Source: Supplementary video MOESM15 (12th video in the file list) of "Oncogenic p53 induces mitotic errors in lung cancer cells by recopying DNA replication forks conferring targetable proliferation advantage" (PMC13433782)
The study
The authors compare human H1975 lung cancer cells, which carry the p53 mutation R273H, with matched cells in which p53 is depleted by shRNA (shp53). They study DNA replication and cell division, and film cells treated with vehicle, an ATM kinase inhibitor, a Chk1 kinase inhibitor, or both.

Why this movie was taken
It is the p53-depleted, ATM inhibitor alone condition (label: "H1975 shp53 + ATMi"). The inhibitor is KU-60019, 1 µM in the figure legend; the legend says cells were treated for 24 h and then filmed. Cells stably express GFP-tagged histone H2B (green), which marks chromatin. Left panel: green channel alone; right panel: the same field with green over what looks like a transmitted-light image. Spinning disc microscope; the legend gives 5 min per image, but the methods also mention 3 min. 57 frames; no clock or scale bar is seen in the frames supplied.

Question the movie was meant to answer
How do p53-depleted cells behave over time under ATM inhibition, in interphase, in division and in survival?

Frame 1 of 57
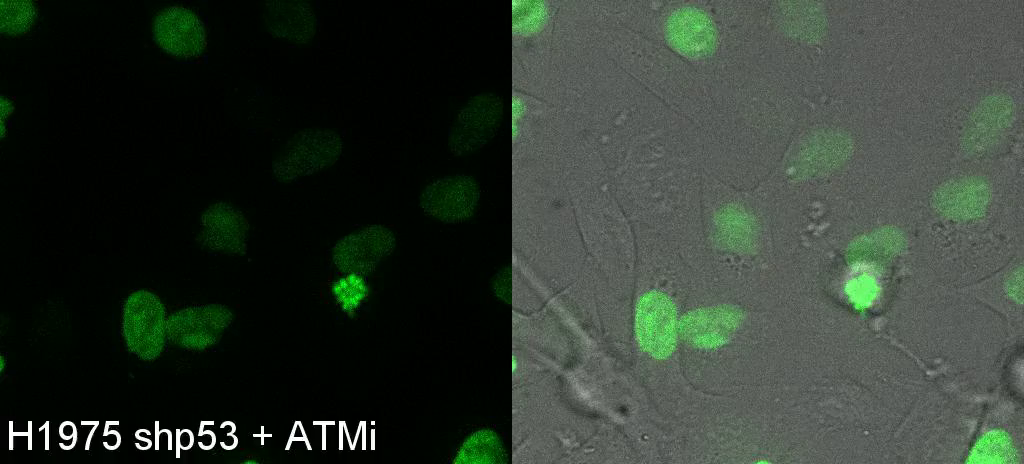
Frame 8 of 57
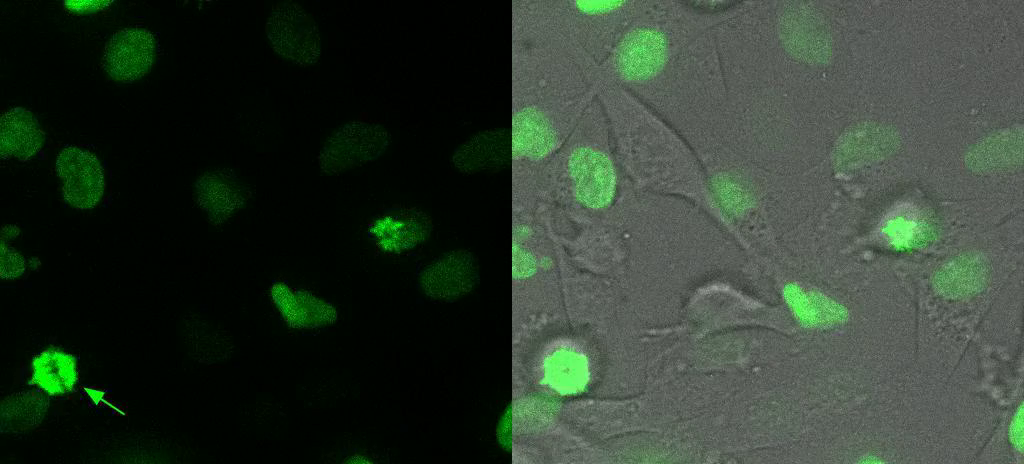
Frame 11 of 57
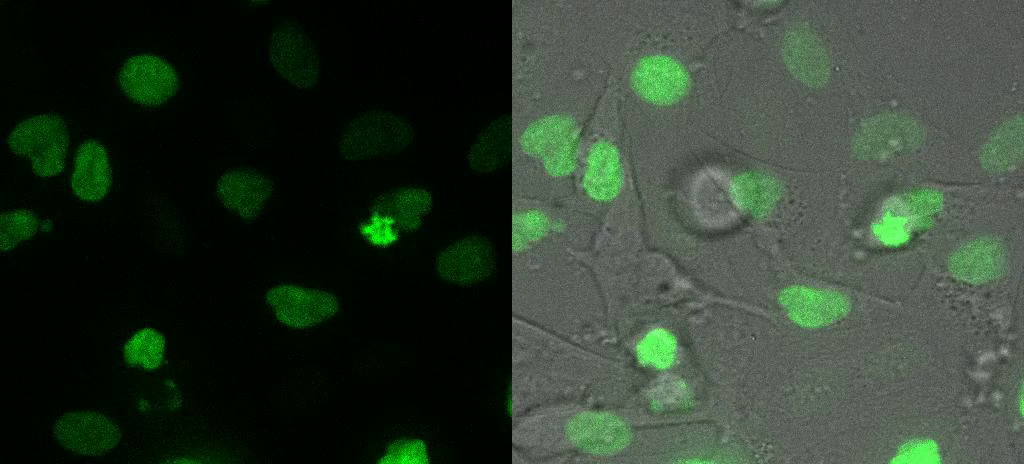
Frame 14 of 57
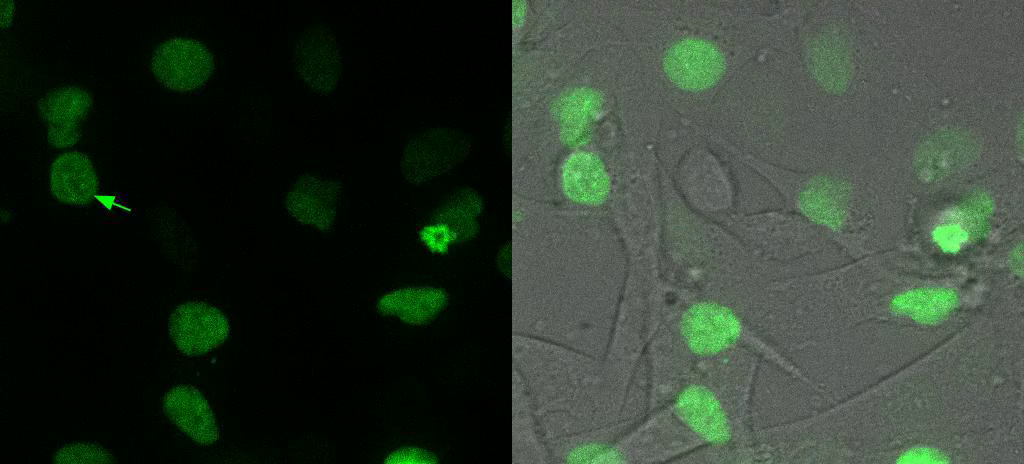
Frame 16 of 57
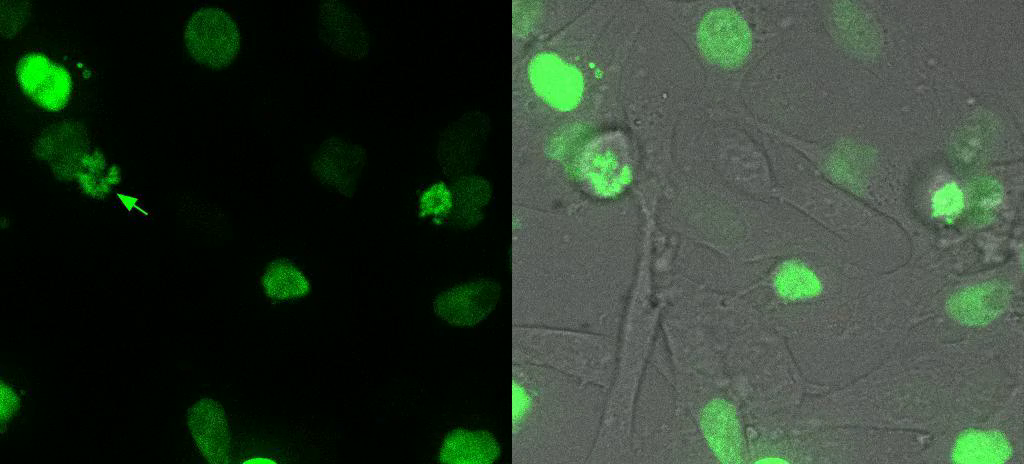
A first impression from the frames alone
One extreme mitotic arrest among cells that all divide quickly. Seen: this cell is already condensed at frame 1 and shows no anaphase while in clear view to about frame 26 (nominal 125-130 min). A matching spiky mass returns at the same place until about frame 52. Five labelled neighbours separate their chromosomes within about three images of chromosome resolution. Established: a persistent arrest normally needs an active spindle checkpoint, and ATM loss has been reported to weaken that checkpoint in other cells. Inference: the block is private to this cell, for example unattached kinetochores, a damaged spindle or cohesion fatigue. The checkpoint can therefore still hold with ATM inhibited, if the drug acts fully. Identity after frame 30 is likely but not certain.

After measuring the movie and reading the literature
One cell stuck in mitosis, not shown drug-specific
One cancer cell stays with condensed chromosomes for at least 27 images while five neighbours divide in a few, but the paper's own graph shows slow divisions about as often without the drug, so it tells us little about ATM.

No test of mechanism can be run on this movie: it has no readout of ATM activity, spindle, kinetochores or checkpoint proteins, no clock and no z-stack. What follows concerns one cell, out of six GFP mitoses followed.

That rounded H1975 shp53 cell is already condensed at frame 1. Its chromosomes are seen in 26 of the first 27 frames; in frame 21 the cell body remains while the chromatin is out of focus. The arms rearrange in each image, often around a central hole, and the mass resembles a normally dividing neighbour in size and brightness. It is probably alive and held in prometaphase, though a tumbling dead cell is not fully excluded. Five neighbours separate their chromosomes in about three to five images, two of them checked at full size.

The claim to frame 52 is not supported. The rosette is absent in frames 28-32, when a second rounded cell lies near, and returns about 80 px away. It is more likely than not the same cell to frame 48. The object at frames 50-54 is brighter and about 150 px from that of frame 48, while neighbours hardly move; it is probably another cell.

The clock is uncertain. Panels of the shCT DMSO row in Fig. 7A match its movie at about 9 min per frame overall, but their labels are uneven and the legend says 5 min. The visible minimum is 2.2 h at 5 min, or about 4 h if the slower rate applies here.

Is it exceptional? By eye, Fig. 7D shows mitoses of about 2.4 h or more in 5 of 31 ATMi and 5 of 31 vehicle shp53 cells. Against my reading: that cut was chosen after seeing the bars; at 4 h or more the count is 1 of 31 against 0 of 31; and 0 of 4 other movies shows such a cell, one of them too short to do so. These numbers show no drug effect but cannot exclude one.

Published work finds that ATM loss or KU-55933 lowers the nocodazole-arrested fraction in HeLa. One arrested cell neither supports nor contradicts that. Light can lengthen mitosis, by minutes on average.

Verdict: a real prolonged mitosis for 27 frames, most simply a member of a long tail that the authors already plot but do not discuss in the passages read (about 0.65). It does not show that the checkpoint holds without ATM, nor that the block is private to this cell. Interest is low.

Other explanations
1. ATM inhibitor causes or lengthens the arrest. For: the longest bar is in ATMi; 0 of 4 other movies has such a cell. Against: 5/31 vs 5/31 at 2.4 h or more; ATM loss is reported to weaken nocodazole arrest. About 0.12.
2. Light-induced mitotic delay. For: 488 nm light prolongs mitosis in H2B-labelled RPE1 cells. Against: published mean shift is about 20 to 29 min; five neighbours in the same light divide quickly. About 0.08 as main cause.
3. A dying or dead mitotic cell with persistent condensed chromatin. For: debris and blebs nearby, mainly after frame 28. Against: arms rearrange (though tumbling could mimic this), area and intensity match a live mitotic neighbour. About 0.12.
Remainder about 0.03: other.
Separate question, track identity: a join of two cells is very unlikely in frames 1-27, possible at 28-33 (about 0.3), probable at 48-50 (about 0.7). This shortens the claim, not the first 27 frames.
Repeated or frozen frames: excluded, every consecutive pair differs (mean difference 6.7-9.8).

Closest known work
NEAREST: PMC13433782, the source (opened): same cells and drug; Fig. 7D already plots long mitoses in both ATMi and vehicle. What is left as new is only the chromosome-level view of one such cell, a rosette without anaphase, and its minimum length.
PMC8924061 (passages opened): ATM knockdown, or KU-55933, lowers the mitotic fraction under nocodazole in HeLa; a population result with a spindle poison, not a spontaneous single-cell arrest. It cites Yang 2014 on Mad1 S214 (not opened).
PMC10620154 (passages opened): blue light prolongs mitosis in H2B-labelled RPE1 cells; other cells, much smaller shift.
PMC12832742 (abstract opening only): variable fates of cells arrested by a kinesin inhibitor.
Four searches, matching titles and abstracts only, gave no report of spontaneous arrest in H1975 shp53 with KU-60019.

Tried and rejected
Monopolar spindle from the ring shape: rejected, an end-on prometaphase ring looks the same. Anaphase at frames 23/25: rejected, 24 and 26 are one mass. Transmitted-light phase correlation gave erratic shifts; nuclei-based voting has only 2-3 votes in some frames, so corrected positions are approximate. No convincing match between the shp53 ATMi row of Fig. 7C and this movie, so the interval comes from another condition. The shCT ATMi row matched no division in its movie convincingly. Bars were read by eye from a low-resolution figure; counts near 2.4 h could shift by one or two. shCT bars (Fig. 7B) were seen but not measured. MOESM12 and 16 not opened.

